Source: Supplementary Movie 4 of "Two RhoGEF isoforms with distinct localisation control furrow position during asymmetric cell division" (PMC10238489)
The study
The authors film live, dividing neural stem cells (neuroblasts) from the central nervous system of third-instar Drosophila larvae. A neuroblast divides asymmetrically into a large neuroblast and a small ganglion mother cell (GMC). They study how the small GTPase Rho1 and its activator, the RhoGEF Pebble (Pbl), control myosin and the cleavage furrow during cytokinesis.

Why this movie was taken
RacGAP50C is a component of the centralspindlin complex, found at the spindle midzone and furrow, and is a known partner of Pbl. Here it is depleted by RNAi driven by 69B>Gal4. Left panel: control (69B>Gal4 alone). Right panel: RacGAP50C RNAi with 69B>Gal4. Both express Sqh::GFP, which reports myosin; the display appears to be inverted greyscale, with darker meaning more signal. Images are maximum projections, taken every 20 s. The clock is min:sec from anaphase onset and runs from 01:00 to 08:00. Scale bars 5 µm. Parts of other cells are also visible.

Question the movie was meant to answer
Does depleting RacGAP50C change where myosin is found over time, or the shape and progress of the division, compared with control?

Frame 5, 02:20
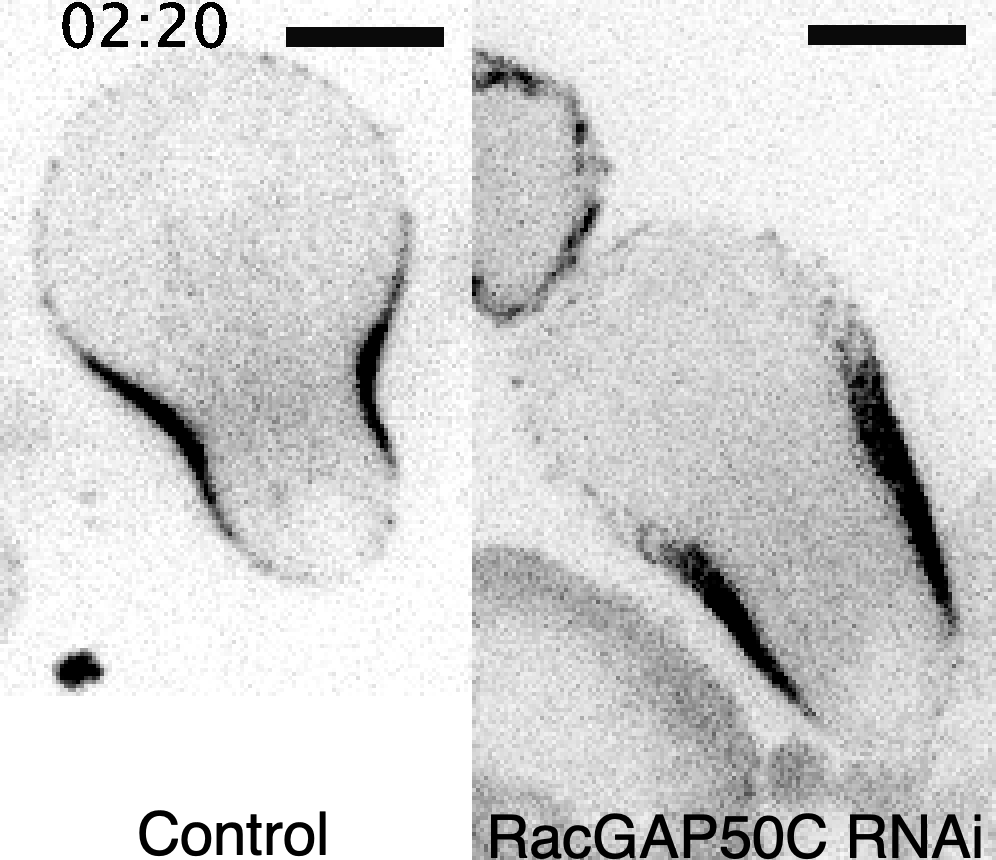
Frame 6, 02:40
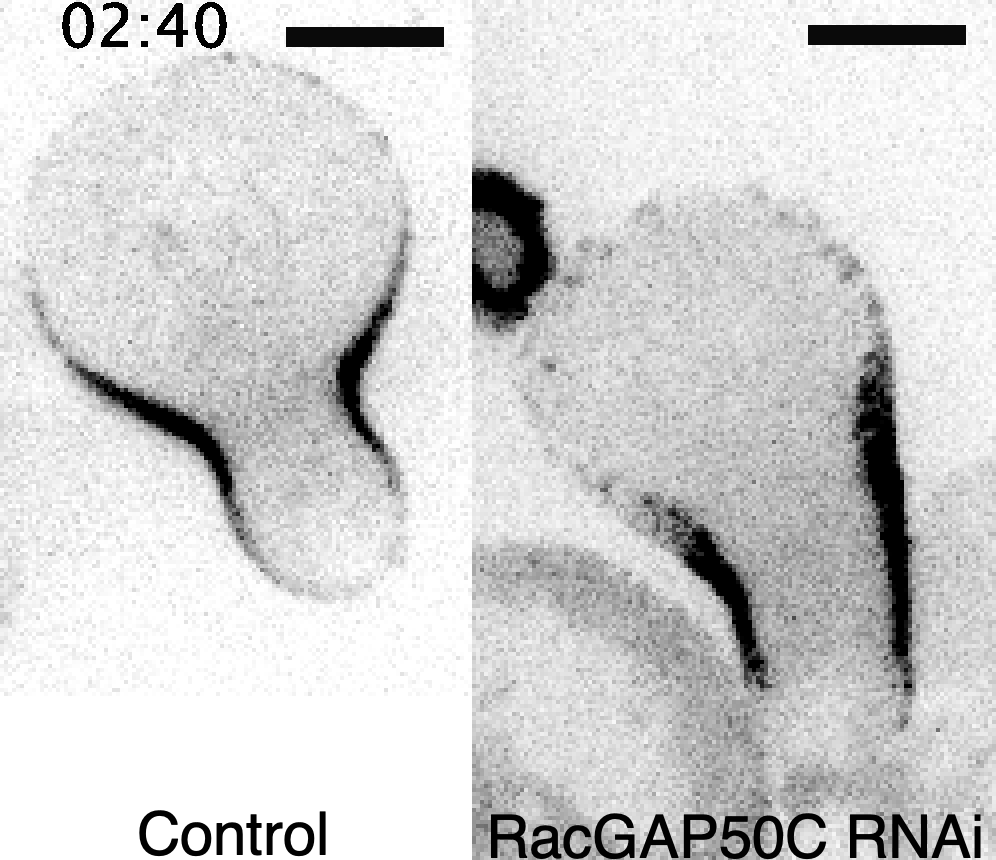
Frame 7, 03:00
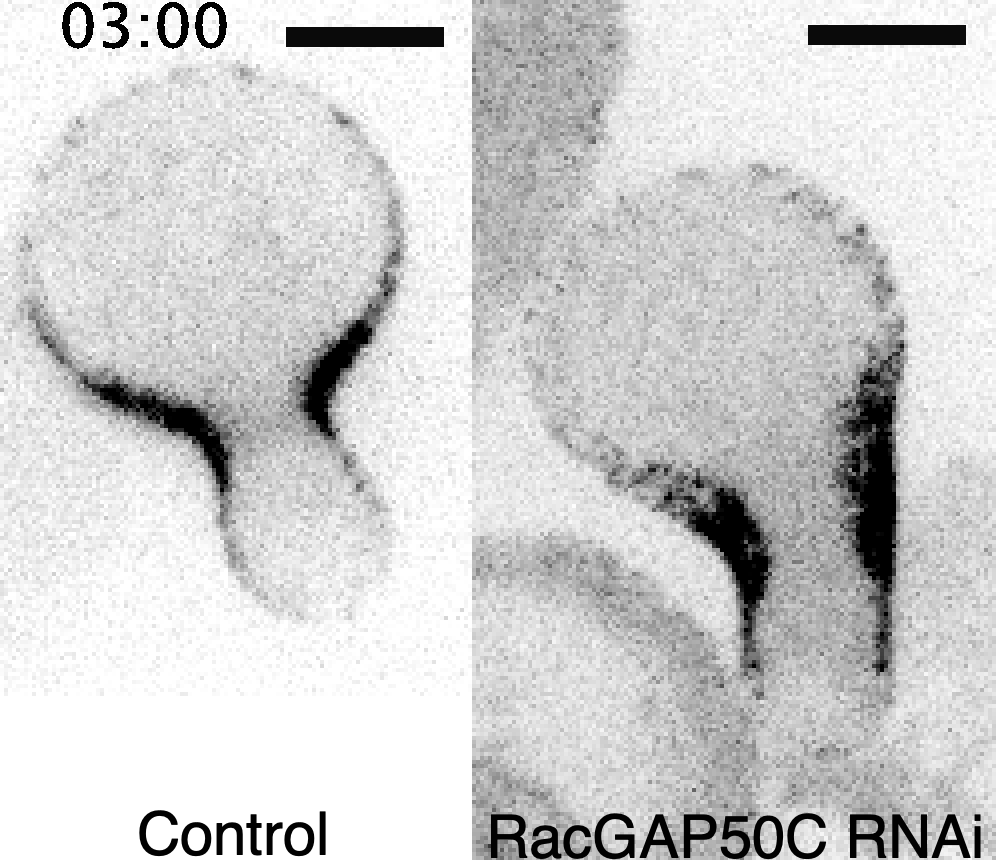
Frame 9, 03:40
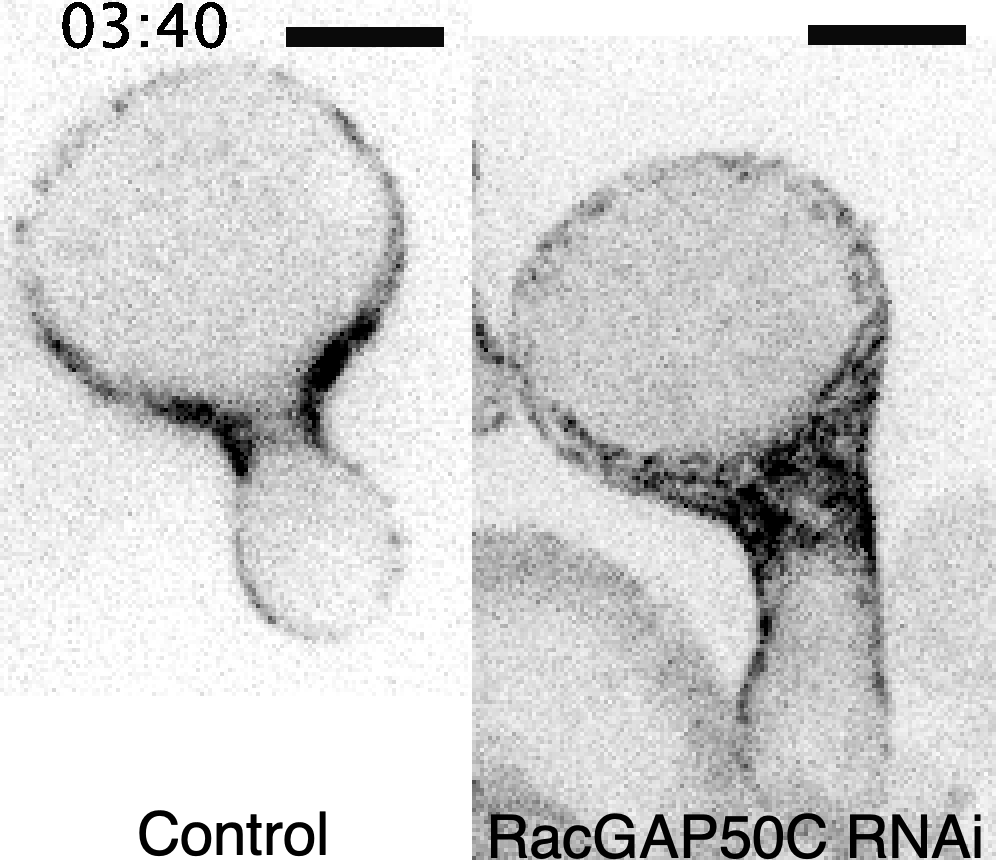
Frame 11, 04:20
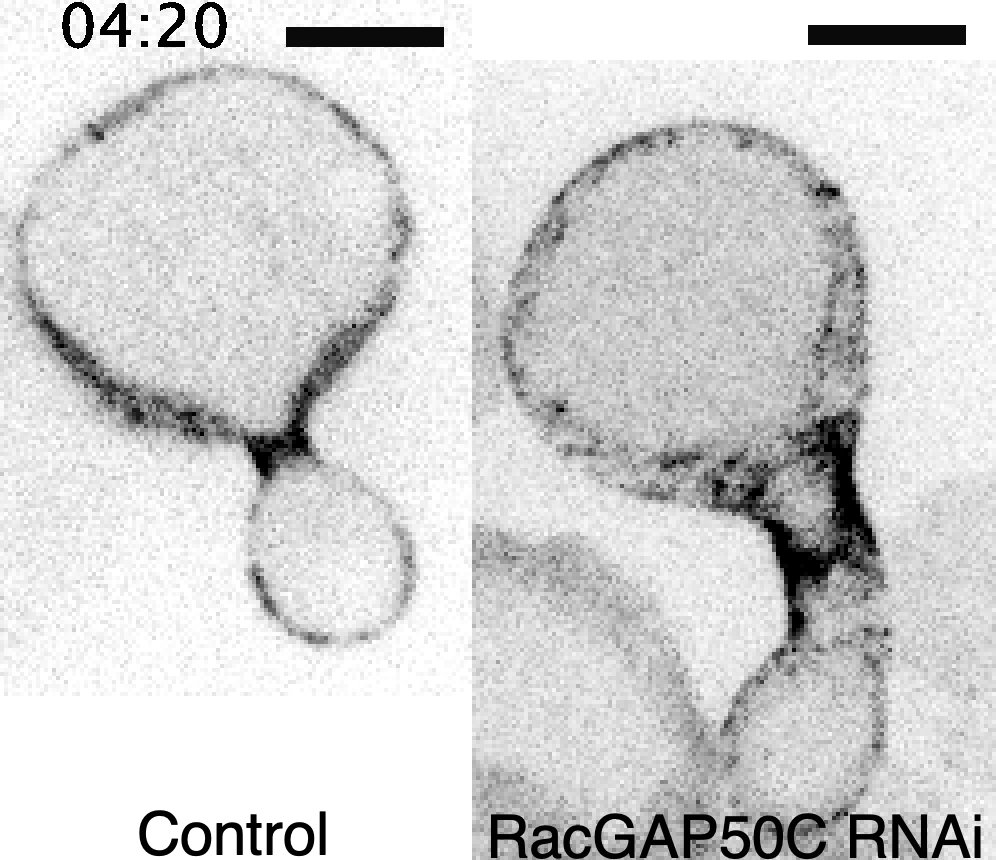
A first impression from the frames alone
The depleted furrow is an open myosin mesh, with many strands running along the division axis instead of around it. Seen: the flank bands thicken inward at 03:00. From 03:20 to 04:00 Sqh::GFP forms a wide network. In close-up, many strands run obliquely from the outer neuroblast flank into the neck. At 04:20 the network opens around a myosin-poor patch bordered by dense strands. The control shows only compact bands and then a knot. Established: a ring closes efficiently when its filaments pull around the circumference, and centralspindlin helps focus Pbl/Rho1. Inference: the depleted furrow may be slow because its filaments are poorly aligned as well as spread out. The thickening before 03:20 suggests part of the mesh is real reorganisation, although face-on cortex probably exaggerates it.

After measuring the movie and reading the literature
Wide myosin mesh, but no proven strand direction
In the one RacGAP50C-depleted cell filmed, the myosin belt around the pinching neck is about twice as long along the neck as in the one control cell and looks like an open mesh, but its strands show no reliable common direction, and it probably became visible because the image slab grazed the cell surface.

First, what is missing: the claim that strands run along the division axis needs end-on z-stacks and a control furrow seen face-on at the same diameter. Neither is available, and the test that could be run came out against the claim.

A neuroblast pinches off its small daughter with a belt of myosin. In the one depleted cell, that belt becomes an open mesh. The mesh is real texture: neighbouring pixels correlate at about 0.5, against about 0 in cytoplasm. It is also long, 3.0-4.8 µm along the neck in frames 8-10, against 1.6-1.9 µm in the one control cell at similar neck width. The pale hole at 04:20 is visible in one frame.

The direction is not established. Against an isotropic null with similar texture, 0 of 3 mesh frames and 0 of 3 shoulder frames have an excess of axial strands. Some results lean the reader's way: frame 8 has few circumferential strands (p 0.05) and frame 9 leans oblique (p 0.06), both uncorrected; frame 10 shows neither. Strong order would have been found in at least 90% of trials, weaker order missed. The eye-catching oblique strands lie on the neuroblast shoulder, where flow or stacked cell outlines could produce them.

The sudden appearance is probably a matter of view. In 20 s the mid-neck signal relative to the flanks rises from 0.20 to 0.50. The Pbl-B cell, 1 of 5 other myosin cells, shows a similar mesh that comes and goes (0.20, 0.51, 0.24), although a closing ring cannot lose its front wall. Sagittal images of depleted and Pbl-B cells show side lines without a mesh. Images are projections of a chosen 'relevant z'. Against this, rim width did not jump at frame 8, flanks thicken beforehand, and the control ratio also rises as its ring closes. The plane change is therefore inferred.

The source paper shows this cell (Fig. 5b), reports the unusually large ring, wide furrow and slower ingression, and explains them by Rho1 activity spread by Pbl-B. I found nothing on strand direction in it. The same group described wide rings and patches leaving a normal ring diagonally (PMC5569077); slow but complete constriction after tum RNAi is known (PMC4544045); networks that start random and align later are known in human cells (PMC5673306).

Verdict: the wide mesh is confirmed in one cell and already published; axial alignment is unconfirmed; misalignment as a cause of slow closure is untested and unsupported here.

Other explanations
1. Filaments misaligned in the ring, contributing to slow closure (the reader's reading). For: in mesh frame 8 circumferential strands are few (0.20, p 0.05) and axial ones lean high (p 0.09); frame 9 leans oblique (p 0.06). Against: 0 of 3 mesh frames and 0 of 3 shoulder frames show significant axial excess; frame 10 is even (0.35 axial, 0.31 circumferential); 12-26% saturation; no matched face-on control. Closure speed was never related to alignment. About 8% likely as an effect of depletion.

2. Shoulder strands are outlines of the tapered cell in neighbouring z-slices. For: maximum projection, and strands roughly parallel to the inner arc. Against: no rim-width jump. About 30% as the source of some shoulder strands; compatible with the best explanation.

3. Outward myosin flow: PMC5569077 reports patches leaving the ring diagonally in normal neuroblasts. For: same cell type, oblique direction. Against: texture could not be tracked; best match 0.36-0.41, one at the search limit. About 40% as a contributor.

4. Real in-plane reorganisation at 03:20 instead of a view change. For: flank thickening before it; no rim jump. Against: the Pbl-B mesh vanishes again, and sagittal images lack a mesh. About 20%; it would not by itself give alignment.

5. Camera noise or compression: rejected by pixel correlation.

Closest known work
Nearest: PMC10238489 (source, opened): same cell, same wide furrow, dilution and slow closure; does not analyse mesh or direction.
PMC5569077 (opened, passages; same group 2017): Sqh::GFP neuroblasts with trailing chromatids build wide rings with mildly affected furrowing; surface views of normal cells show patches extruded from the ring and moving diagonally to the pole. No RacGAP50C loss; no alignment measure in the passages read; its Fig. 3d not seen.
PMC4544045 (opened, passages): tum/RacGAP50C and pav RNAi neuroblasts constrict slowly but finish; no mesh described in the passages read.
PMC5673306 (opened, passages): human furrows start as a randomly oriented actin network that later aligns along the equator, dependent on myosin II; different organism and label, no centralspindlin loss.
PMC7546906 (search abstract only): C. elegans myosin and plastin align and compact equatorial F-actin.
Left as new: only strand direction in a RacGAP50C-depleted furrow, for which I found no measurement in these searches, and which did not pass the tests here.

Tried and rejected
Structure tensor at two scales and with eroded regions: no stable axial direction. Isotropic null with correlated texture, for coherence and for axial and circumferential shares, in the depleted mesh, right shoulder and Pbl-B mesh: no axial excess in any of 8 region-frames; coherence passes in 2 of 8 (shoulder frame 9, Pbl-B frame 4), both oblique. Injected strands: strong order detectable, weak not. Control flank coherence (0.31-0.82 at the fine scale) includes band edges, so it is not evidence of aligned control filaments. Rim-width test for extra slices at frame 8: no jump, against my view-change reading. Frame-to-frame tracking: weak, unusable. First row-profile widths included the shoulder and were replaced by hand-set edges.

